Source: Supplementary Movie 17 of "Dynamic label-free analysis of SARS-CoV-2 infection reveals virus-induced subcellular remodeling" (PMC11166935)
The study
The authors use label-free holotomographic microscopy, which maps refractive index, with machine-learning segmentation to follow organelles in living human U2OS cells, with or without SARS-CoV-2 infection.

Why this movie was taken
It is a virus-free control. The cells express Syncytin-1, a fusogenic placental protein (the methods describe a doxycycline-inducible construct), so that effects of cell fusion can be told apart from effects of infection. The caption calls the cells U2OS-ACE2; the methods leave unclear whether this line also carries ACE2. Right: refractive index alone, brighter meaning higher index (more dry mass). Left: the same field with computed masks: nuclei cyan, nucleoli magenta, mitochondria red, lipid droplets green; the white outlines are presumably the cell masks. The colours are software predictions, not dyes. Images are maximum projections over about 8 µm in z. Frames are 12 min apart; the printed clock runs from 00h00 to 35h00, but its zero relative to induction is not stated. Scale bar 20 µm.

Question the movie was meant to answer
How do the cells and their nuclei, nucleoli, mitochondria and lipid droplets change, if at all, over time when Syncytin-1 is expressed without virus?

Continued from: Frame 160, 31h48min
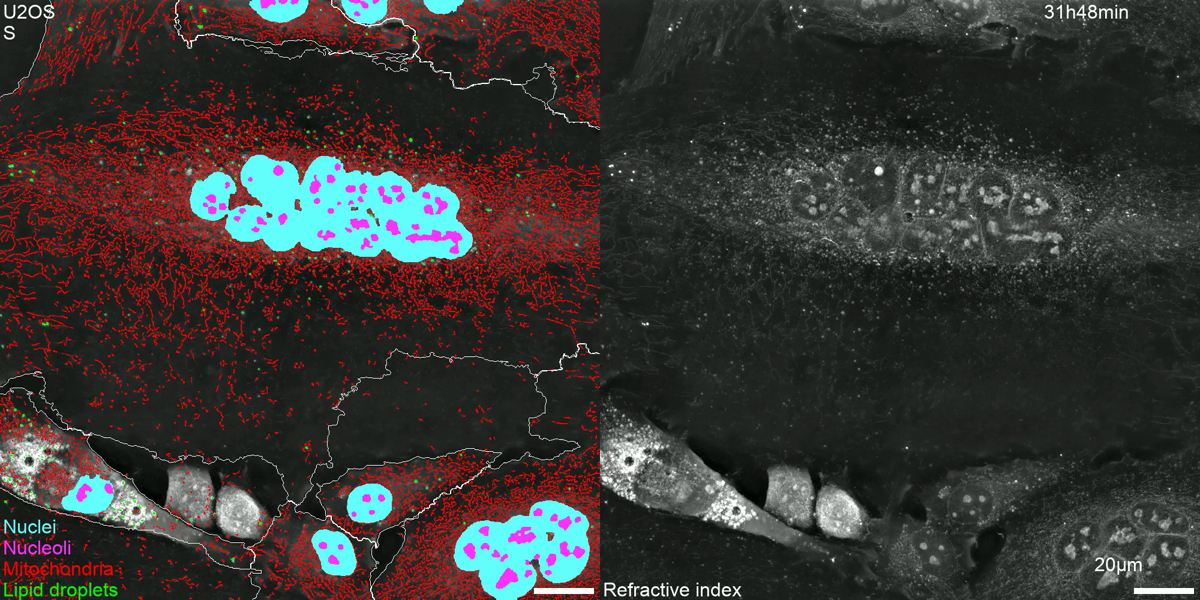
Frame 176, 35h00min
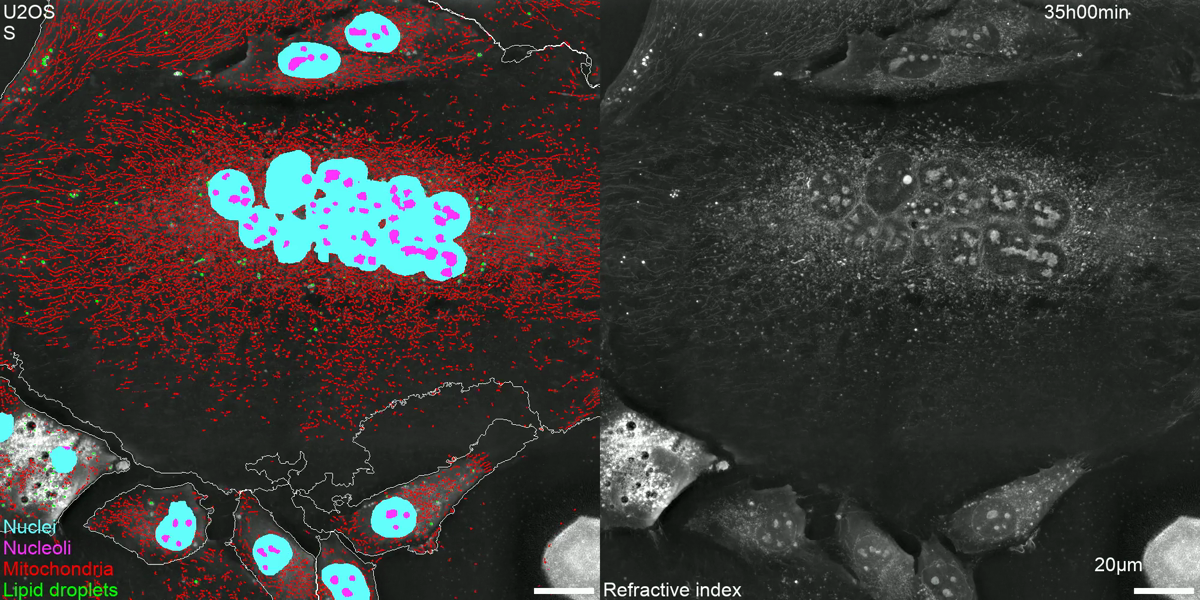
The second syncytium abruptly gives up its spread shape while the main one persists. At 32h48 its nuclear cluster is still flat and attached, with nucleoli; by 33h00 open substrate replaces it, and a smooth, dense, round body lies at the cropped edge. It has detached and contracted within 12 min. Collapse or death could explain this, but single cells here round for mitosis equally fast, so joint mitotic rounding is also possible; no chromosomes are resolved, and it stays dense to 35h00. The bordering mononucleate cell is drawn into a thin taper at once, then widens again, as if briefly pulled.

The main syncytium stops its upward transport by about 33h00. Its pack broadens as the right end sinks several micrometres, and mitochondria, many in short pieces, surround it more evenly. Thirteen nuclei still appear distinct, with nucleoli. The pale nucleus keeps its dense sphere, now about 3 µm wide and near its rim. It has travelled with this nucleus throughout, so a compacted nucleolus is more likely than an overlying droplet.

The small neighbour's daughters have nuclei by about 32h00 and stay separate. The granular cell withdraws its tapering end between 34h00 and 34h12, becoming denser and more vacuolated, probably stressed. Two mononucleate cells enter from above but keep sharp edges against the syncytium.

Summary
U2OS cells expressing Syncytin-1 begin as separate, almost all mononucleate, crawling cells (00h00). Many divide between 05h and 10h, and their daughters respread into contact with neighbours. By 10h36 borders disappear and mitochondrial threads cross them, leaving five nuclei in one cytoplasm. Syncytin-1, which in placenta merges membranes by binding ASCT2 (PMC11536146), is the likely fusogen. Recruitment brings the visible nuclei to thirteen by about 15h00. The syncytium then gathers its nuclei: an arc at 16h48 folds into a compact pack by 18h48 and two rows by 20h48. Mitochondria crowd around the pack and thin out at the periphery. The pack later travels as a unit, about 40 µm upward from 28h12 to 31h48. Dynein on shared microtubules, cytoplasmic flow or contraction could drive this. The nuclei touch without visibly merging through 35h00. A second syncytium, probably formed by 13h00, lines up its nuclei and forms a rosette before detaching and rounding between 32h48 and 33h00.

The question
The movie answers this partly. It shows clearly that nuclei cluster but remain distinct, with rims visible at 18h12 and 25h12; merged masks at 35h00 do not show nuclear fusion. Nucleoli persist in nearly all nuclei, without obvious fragmentation or loss. Mitochondria shift from threads in single cells (00h00) to a dense halo with many short pieces (25h12, 35h00), though thin peripheral threads remain. Lipid droplets mark the older nuclei at 11h00, then become sparse and scattered, probably through dilution; no general accumulation appears in the syncytium. In one of the study's uninfected control movies, sampled frames to 37h show crowded cells with single nuclei and no nuclear clusters, so crowding alone does not explain the fusion. Without an uninduced control of this line, Syncytin-1 signal or measurements, I cannot separate the organelle effects of fusion from expression, spreading or time.

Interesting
The main syncytium's fusions are concentrated between about 10h and 15h. Afterwards neighbours touch it for hours without clear joining, although a new daughter probably fuses with another cell at about 20h, so fusion has not stopped everywhere. Falling Syncytin-1, receptor interference at ASCT2, or unequal expression could explain this. The pattern is fairly sure, the cause unknown. Surface staining of both proteins and adding fresh labelled cells would test it.

No nucleus visibly enters mitosis after joining the main syncytium, over up to 24 h, while unfused neighbours divide (22h00, 24h36, 31h00). Fusion may cause cell-cycle exit, as in trophoblasts. I am moderately sure of the absence, but it is one syncytium and about one cycle long, and the second syncytium's sudden rounding at 33h00 could be collapse or a joint mitotic entry. FUCCI reporters, EdU and p21 staining would test it.

One large, pale nucleus lacks ordinary irregular nucleoli. It arrives with a dense sphere about 3.5 µm wide (14h36), shows fine envelope-like lines from about 16h, and still carries the sphere, slightly smaller, at 35h00. The sphere travels with this nucleus for 20 h, so it is more likely a compacted nucleolus than an overlying droplet, and the difference was there on arrival. Low ribosomal transcription or damage could explain it, and sharing cytoplasm did not correct it. I am unsure of the cause. Fibrillarin, 5-EU, DNA and neutral-lipid staining with z-sections would decide.

